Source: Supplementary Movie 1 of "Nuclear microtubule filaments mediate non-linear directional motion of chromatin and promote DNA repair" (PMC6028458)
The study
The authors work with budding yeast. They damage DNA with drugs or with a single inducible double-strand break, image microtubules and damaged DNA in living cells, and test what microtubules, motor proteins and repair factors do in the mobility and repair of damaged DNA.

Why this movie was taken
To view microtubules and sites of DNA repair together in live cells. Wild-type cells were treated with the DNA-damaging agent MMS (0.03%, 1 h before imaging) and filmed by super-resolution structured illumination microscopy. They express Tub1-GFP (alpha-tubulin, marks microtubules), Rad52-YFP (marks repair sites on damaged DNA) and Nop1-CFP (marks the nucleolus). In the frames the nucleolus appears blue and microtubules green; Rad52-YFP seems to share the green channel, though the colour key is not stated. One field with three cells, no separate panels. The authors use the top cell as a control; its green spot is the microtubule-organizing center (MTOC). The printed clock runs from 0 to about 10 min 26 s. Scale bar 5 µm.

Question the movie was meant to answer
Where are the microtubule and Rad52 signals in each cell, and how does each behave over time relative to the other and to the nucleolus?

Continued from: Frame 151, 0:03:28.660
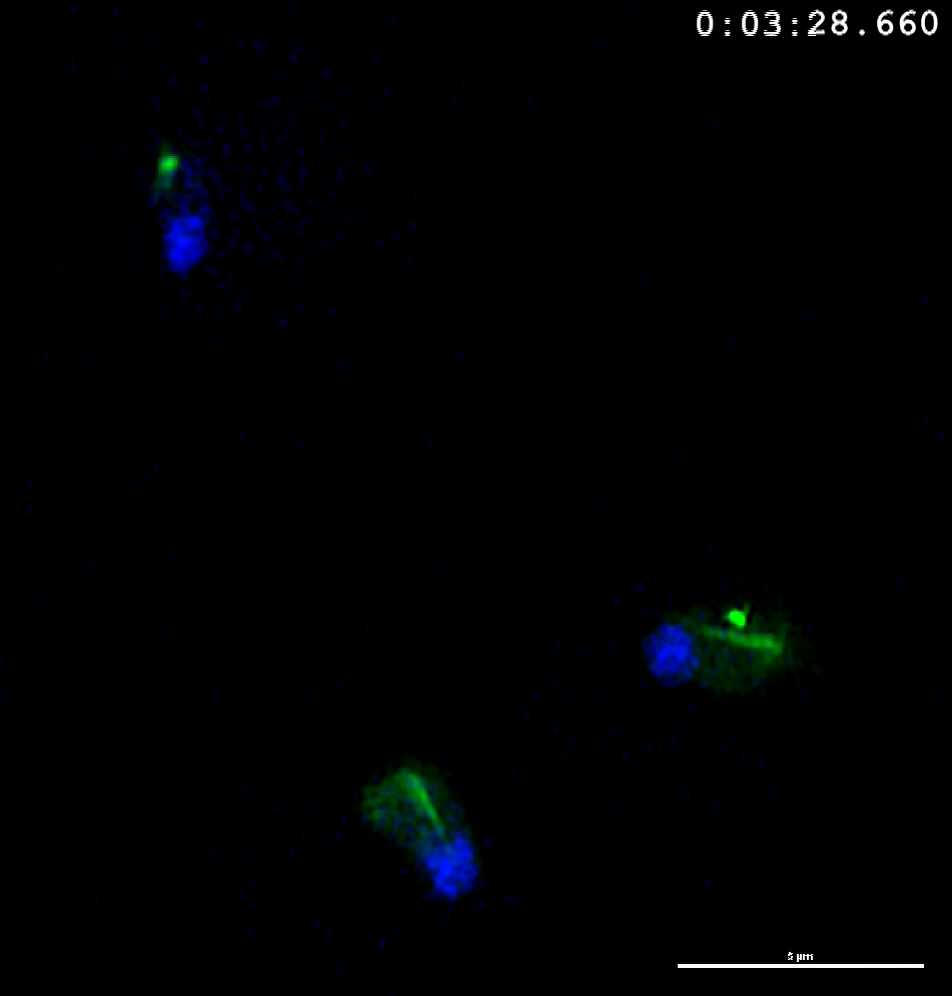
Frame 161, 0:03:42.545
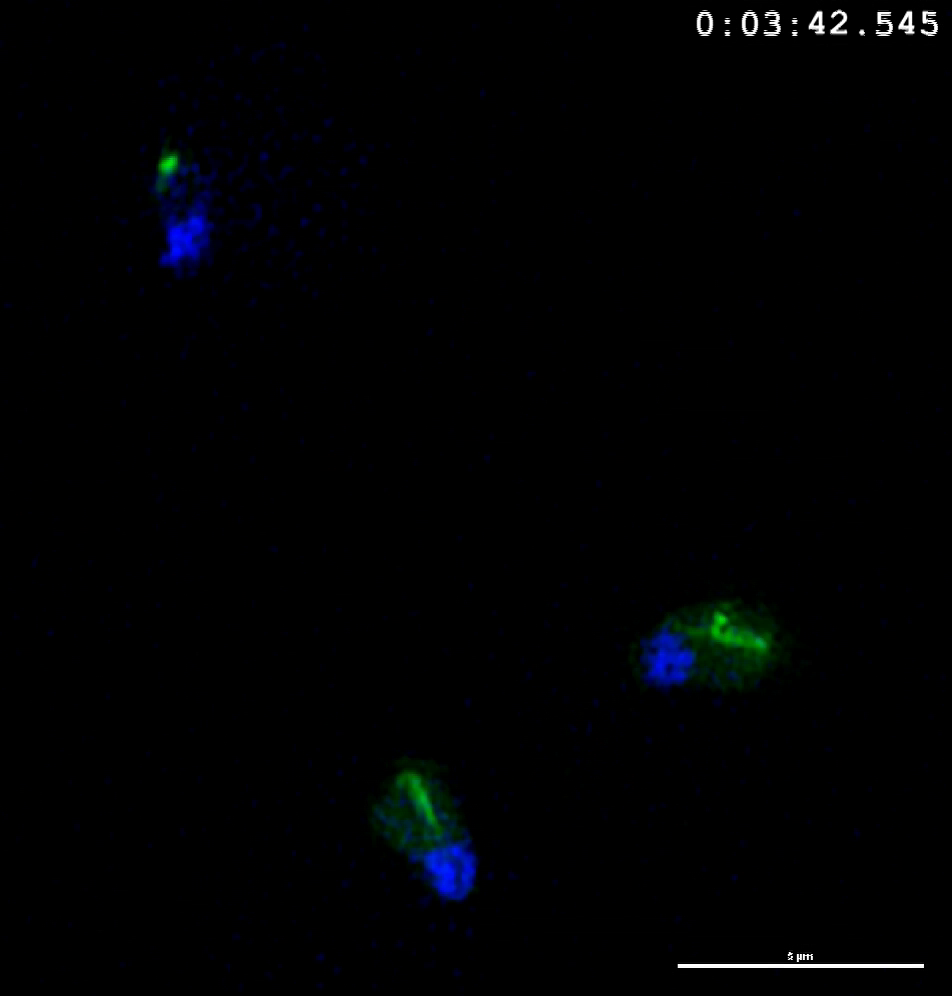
The right-hand cell's probable Rad52 focus may be meeting the microtubule filament. At 209 s it was compact and just off the filament; by 216 s only diffuse, branched signal remained there. At 223 s a smaller, dimmer spot lies about 0.35 µm nearer the nucleolus, with a short bridge joining it to the filament's bright segment. The MTOC end shifts about 0.3 µm the same way but the nucleolus only about 0.1 µm, so the focus and filament may be moving together, as a physical link would predict. The bridge could equally be a bent microtubule or defocused Rad52 overlapping it, and the dimmer spot may not be the whole focus. A thin strand still continues from the bright segment to the nucleolus.

In the lower cell, no focus returns. The filament's fixed end holds its place and looks slightly hooked again, while its free end now stops about 0.3 µm short of the nucleolus, through slight shrinkage or tilt. The control MTOC is unchanged.

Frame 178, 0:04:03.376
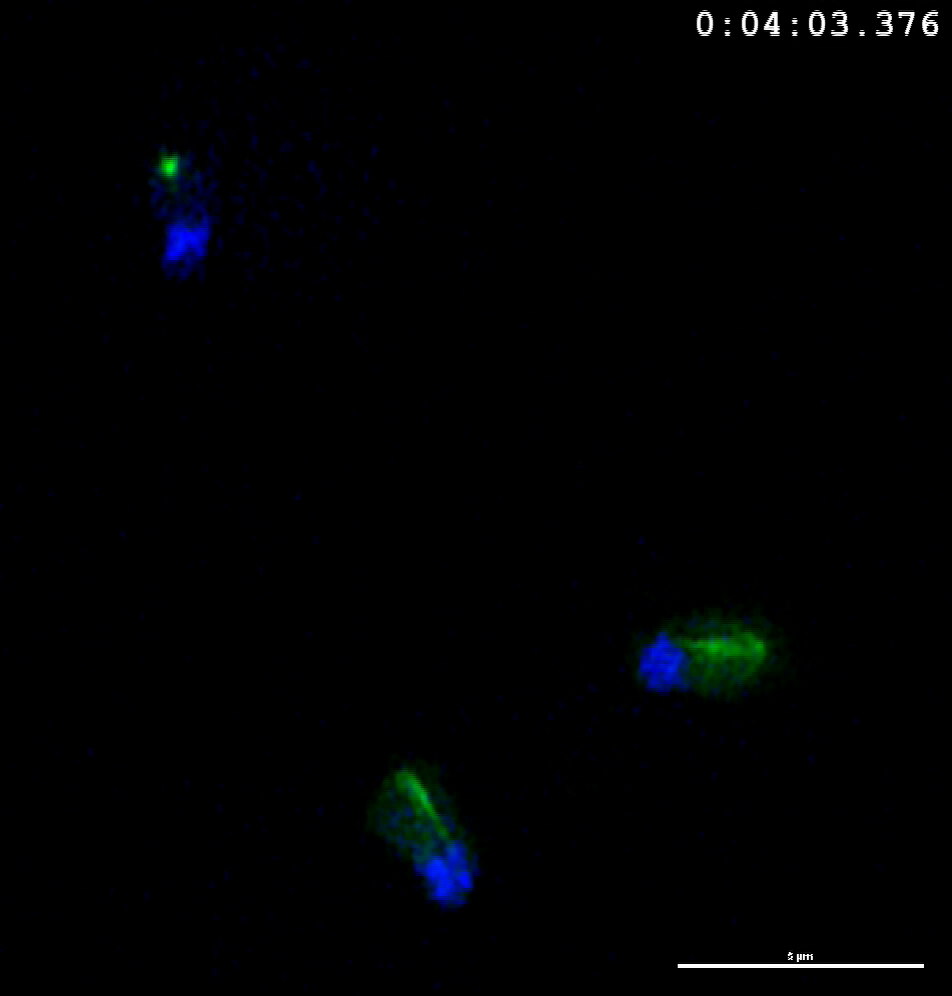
The right-hand cell's microtubule outlasts its apparent contact with the probable Rad52 focus, so the bridge seen at 223 s was at most brief. By 229 s the spot and bridge have blurred into a patch around the middle of the filament. At 236 and 243 s the filament runs straight from the MTOC end to the nucleolar edge, about 1.7 µm, with no separate focus. The focus may have left the plane or be hidden on the filament, where the shared channel would mask it. The bridge may also have been a bent microtubule that straightened. Shared movement of focus and filament therefore remains unproven.

In the lower cell, the filament's free end advances about 0.4 µm to regain the nucleolus, mostly by 236 s, while its other end barely moves. That is roughly 2 µm per minute, plausible for yeast microtubule growth from one MTOC, though tilting back into focus would look similar. No Rad52 focus returns.

The control MTOC holds its place and its short tubulin stub fades.

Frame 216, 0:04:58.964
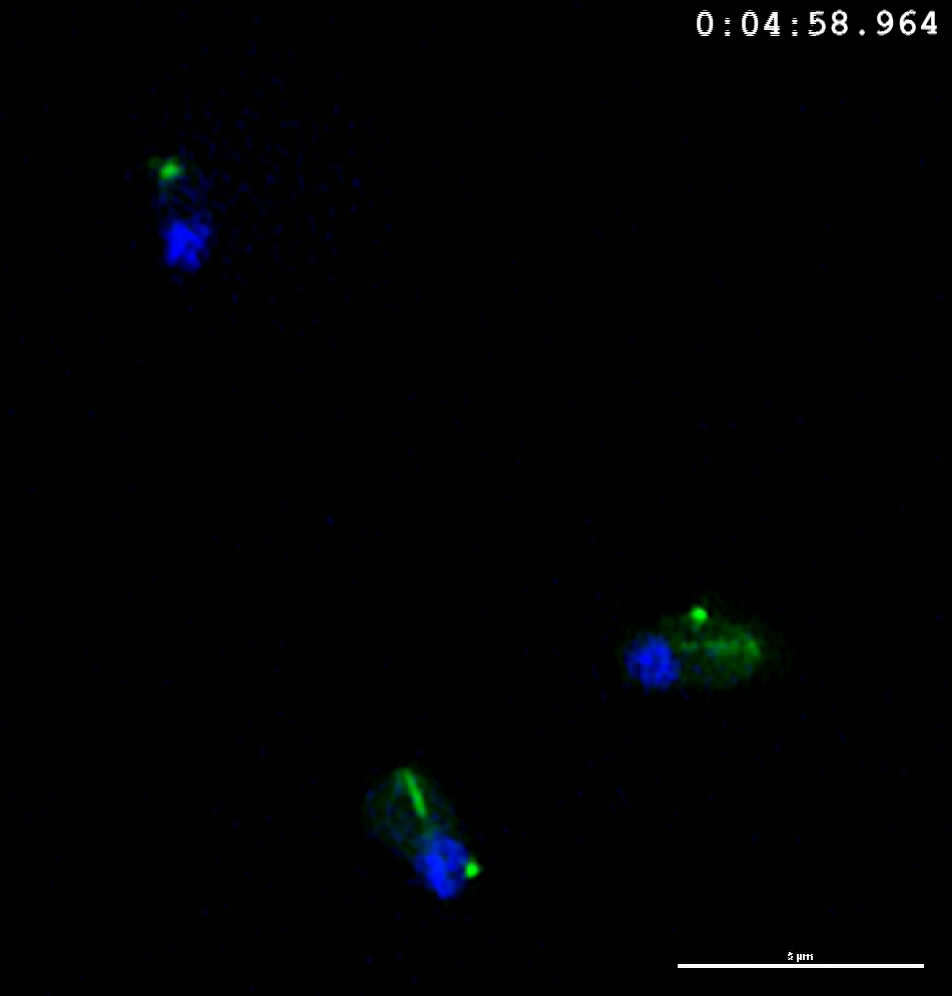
Probable Rad52 foci return in both damaged nuclei, each at the nuclear edge and away from the microtubule. In the right-hand cell, diffuse signal rises beside the filament at 278–285 s, then a compact spot lies about 0.7 µm off it at 299 s. This argues that the earlier bridge was not a lasting attachment. In the lower cell, streaked signal touches the nucleolus at 285 s, perhaps from movement during acquisition, and by 292 s a bright spot sits against its outer side, where it stays at 299 s. It is about 2.4 µm from the filament's fixed end, across the nucleus from the focus lost after 202 s, so it may be the same site relocated or another one. Damaged rDNA can gather Rad52 just outside the nucleolus in other work, but that is only a guess here.

The lower filament's thin outer part fades between 271 and 292 s, so its visible length falls from nearly 2 to about 1.2 µm, while the brighter 1.1–1.2 µm next to the probable MTOC hardly changes. This fits a bundle with one or few microtubules reaching beyond it, and those shrinking back; tilting of the faint part out of focus would look the same. No focus sits at the retreating tip. The control MTOC is essentially unchanged.

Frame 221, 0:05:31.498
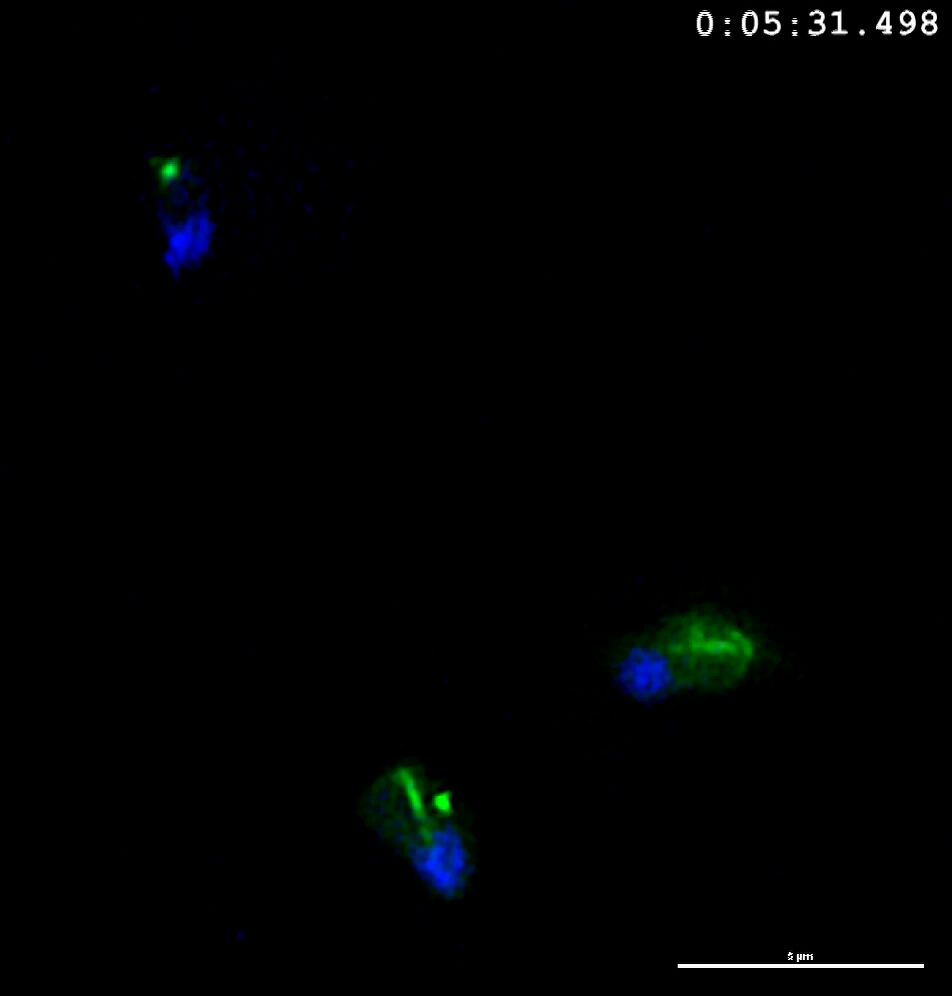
The lower cell's probable Rad52 focus leaves the nucleolus and reappears beside the microtubule, about 1.5 µm nearer the MTOC end, where it is still bright and compact. The nucleolus and the filament's fixed end barely move, so nuclear rotation or drift cannot explain this. The step is large for confined yeast chromatin, even over 32 s. Microtubule-assisted movement is therefore possible, but the path was not recorded and this could be a different focus. It now sits about 0.5 µm off the filament with no visible link. Either way, its stay at the nucleolus was not a lasting attachment, which weakens my rDNA guess. A faint strand again extends the filament to the nucleolus, through regrowth or refocusing.

In the right-hand cell, the focus is lost from the nuclear edge, leaving diffuse signal beside the filament on that side, with a short spur about 0.4 µm long. This could be a microtubule branch or blurred Rad52; contact is unproven. Its filament looks brighter, but that is not evidence of new tubulin: across this gap the tubulin and Rad52 signal rises by about a quarter in both damaged cells and the Nop1 signal falls by about a quarter in all three, so imaging conditions probably changed. The nucleolus shifts about 0.3 µm. The control MTOC stays in place.

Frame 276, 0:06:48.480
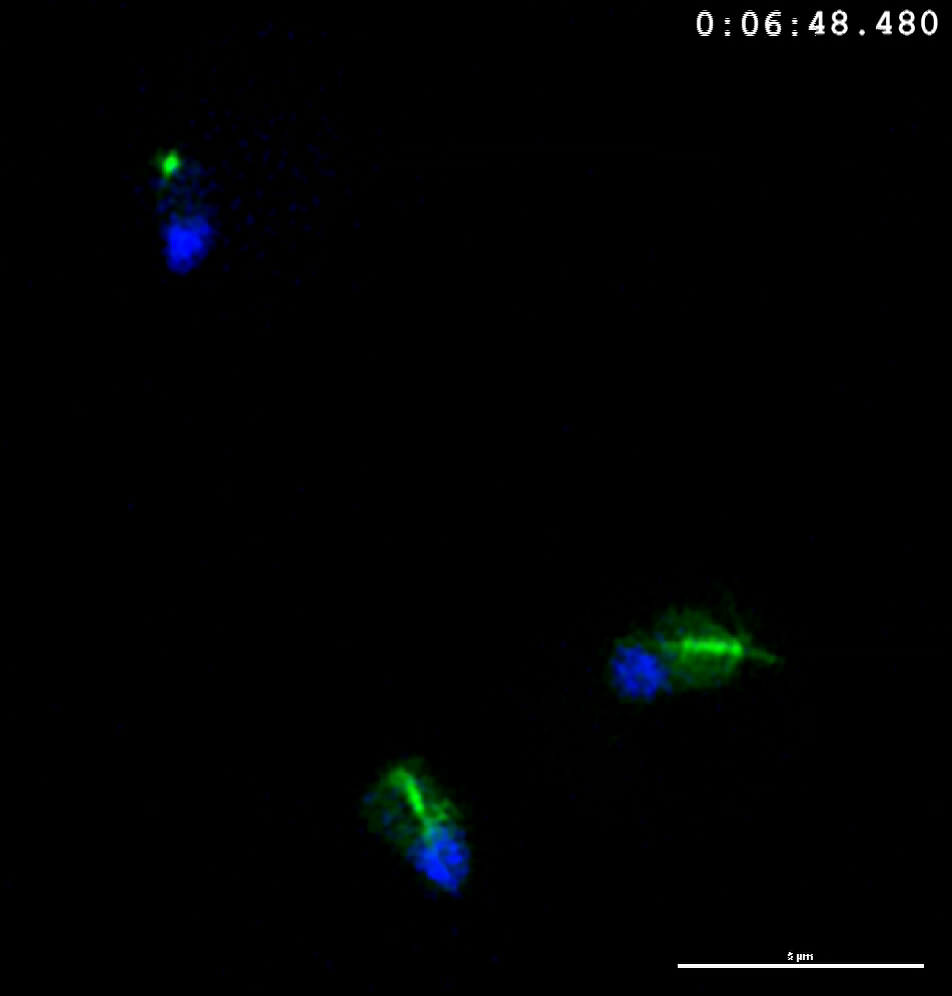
The right-hand cell's microtubule now shows its longest apparent contact so far with a probable Rad52 focus. At 366 s a bright patch lies about 0.2 µm beside the middle of the filament, roughly 0.65 µm from the MTOC end; by 388 s it is on the filament, at 395 s it is stretched along it, and by 402 s it is gone and the filament is thin and straight. In other work Rad52 foci flatten against DIMs like a wetting droplet (PMC7000754), which would fit. The patch shifts only about 0.2 µm toward the nucleolus, which moves similarly, so no transport along the microtubule is evident. Overlapping microtubules or overlap in depth could also explain it. Outward, probably cytoplasmic microtubules leave the MTOC opposite the nuclear filament, supporting a single MTOC there.

In the lower cell, the focus moves about 0.35 µm back toward the nucleolus by 339 s, then winks in and out at almost exactly that place: diffuse or absent at 346–353, 366 and 381 s, compact at 360, 374 and 388–395 s. Repair could hardly finish and restart every 7 s, so this is one persistent site crossing the imaged plane. It stays roughly 0.5–0.6 µm off the filament, shifts about 0.25 µm toward the MTOC side at 402 s, and gives way to diffuse signal by 408 s. The filament still reaches the nucleolus. The control MTOC is essentially unchanged.

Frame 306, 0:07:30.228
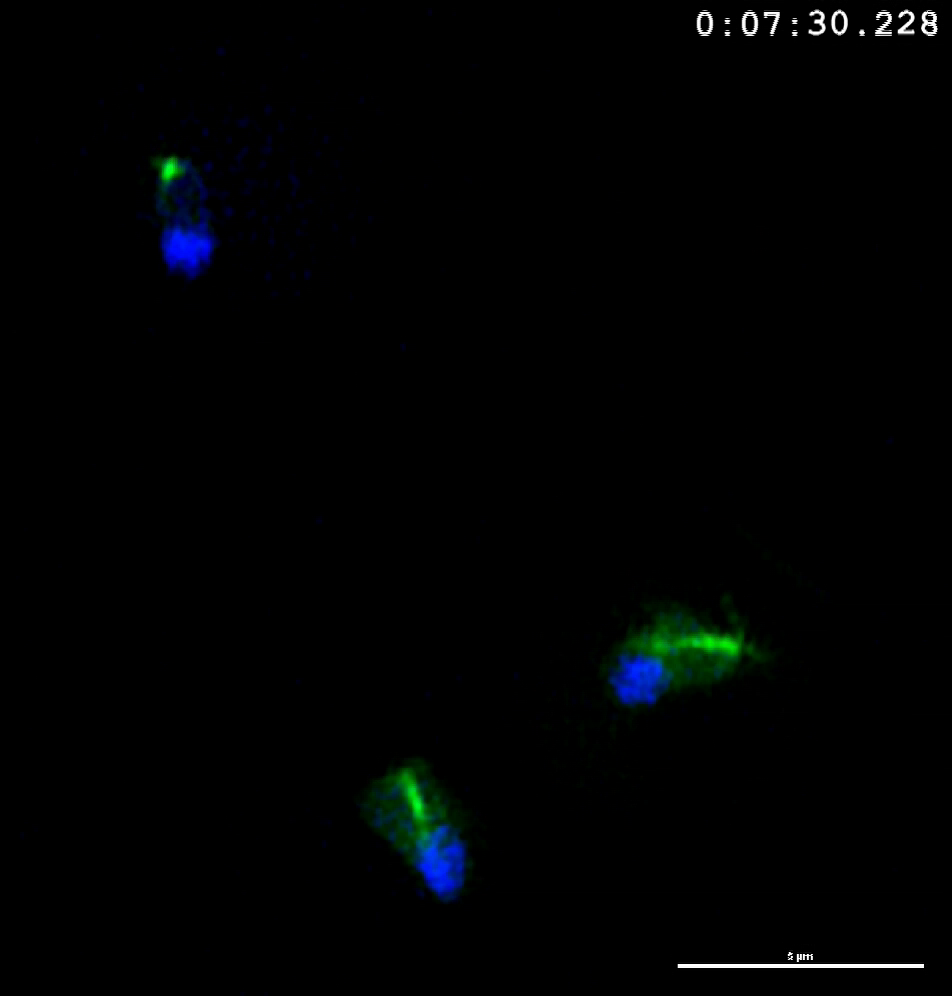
The microtubules in both damaged nuclei persist through an interval with no compact Rad52 focus, so they do not need a visible focus beside them to stay assembled. In the right-hand cell the filament bends rather than staying straight: its nucleolar end curves at 415–422 s, blurs at 429 s beside a diffuse patch near the nucleolus, and by 450 s forms a shallow arc of about 2 µm skirting the nucleolus. The MTOC end barely moves. This fits a flexible microtubule anchored at one end and growing or bending along the nuclear edge, though refocusing of a faint distal strand could explain the extra length. The patch could be defocused Rad52 or a second microtubule. Two outward, probably cytoplasmic microtubules persist at the MTOC, then dim.

In the lower cell, diffuse signal by the nucleolus fades by 422 s, returns at 436 s and is gone by 443 s. This may be the same Rad52 site crossing focus, but it never becomes compact. The filament keeps its place. The control MTOC is unchanged.

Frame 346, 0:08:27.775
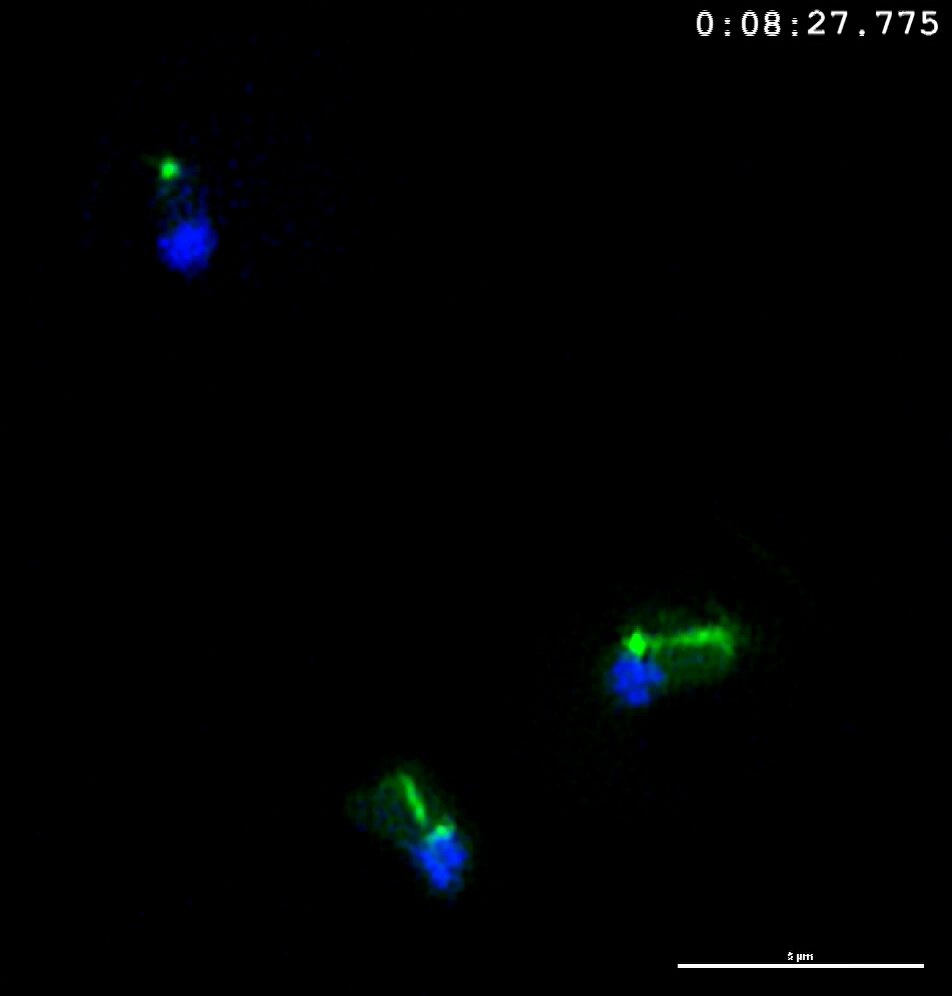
Probable Rad52 foci now meet the nucleolar ends of the microtubules in both damaged nuclei, the clearest tip contacts so far. In the right-hand cell, diffuse signal spreads over the nucleolus at 457–478 s, then drops away as a compact focus appears at the nucleolar edge at 485 s, so the damaged site probably rose into the imaged plane there rather than formed anew. A thin strand joins the focus to a filament about 2 µm long. It sits up to about 0.2 µm off the strand at 492 s, then is in line with it again at 499–508 s, moving little overall. This suggests a loose, renewable link between damaged DNA and a microtubule end rather than continuous transport, although chance overlap in depth remains possible.

In the lower cell, a bright focus is back beside the nucleolus by 471 s, moves about 0.4 µm toward the filament by 485 s, and is lost as a separate spot at 492 s, when the filament reaches the nucleolus with a brighter tip. At 499 s a diffuse patch lies at that tip on the nucleolar edge, and by 508 s a spot has moved back about 0.5 µm to the filament's other side. The site thus probably wanders across the tip rather than staying on it.

Both probable MTOC ends barely move, so spindle-pole motion does not explain these encounters. The control MTOC is unchanged.

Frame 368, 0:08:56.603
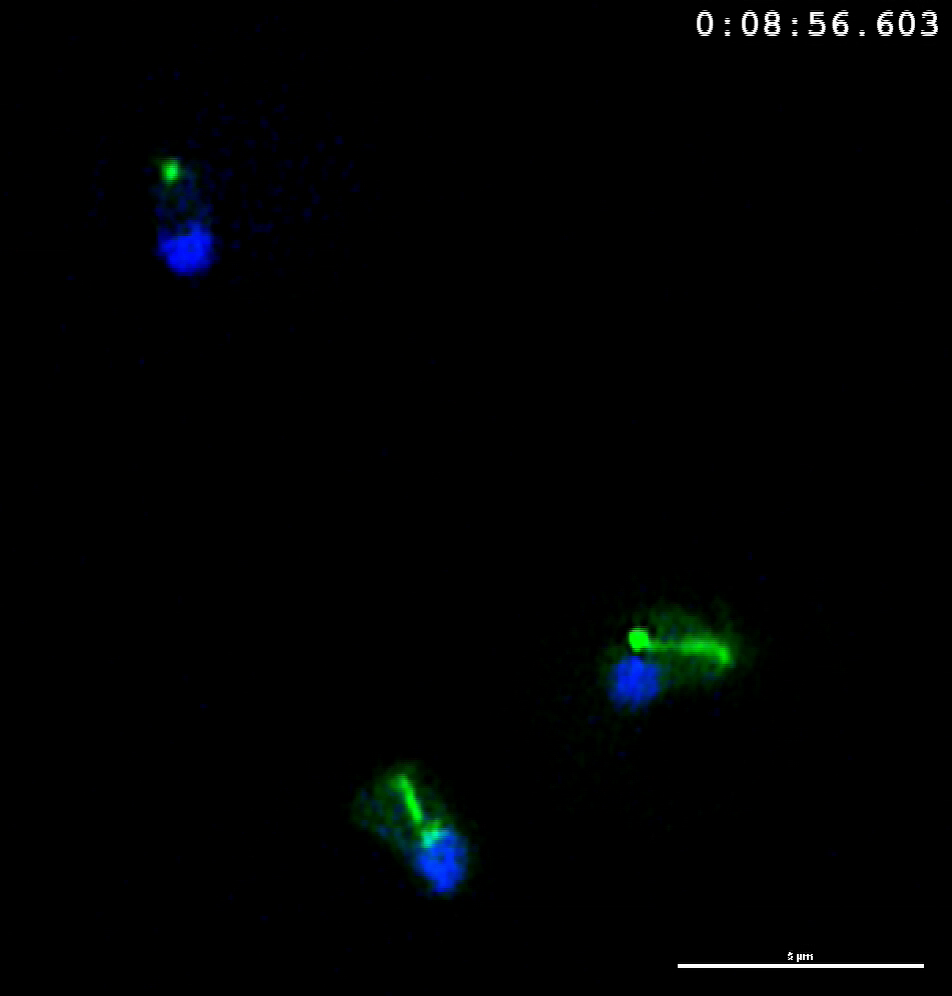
The right-hand cell's probable Rad52 focus stays bright and compact at the nucleolar edge throughout, its longest steady stay so far, while the microtubule pivots at its other end. The MTOC end moves about 0.4 µm, but the focus moves only about 0.1 µm, so pole motion is not dragging it. The filament's faint distal part reaches or nearly reaches the focus most of the time, but seems to stop about 0.3 µm short at 523 s. A loose link, or a site held at the nuclear edge that the microtubule meets repeatedly, would fit; directed transport is not evident. The dark ring around the focus, probably a reconstruction effect, could hide a thin connection.

In the lower cell, the patch condenses at the filament's tip by 516 s, shifts about 0.3 µm across the nucleolus at 523–530 s as a diffuse signal, and returns to the tip by 537 s. The nucleolus and MTOC end hold nearly still. This resembles local wandering with repeated tip contact, though depth overlap remains possible. The control MTOC is unchanged.

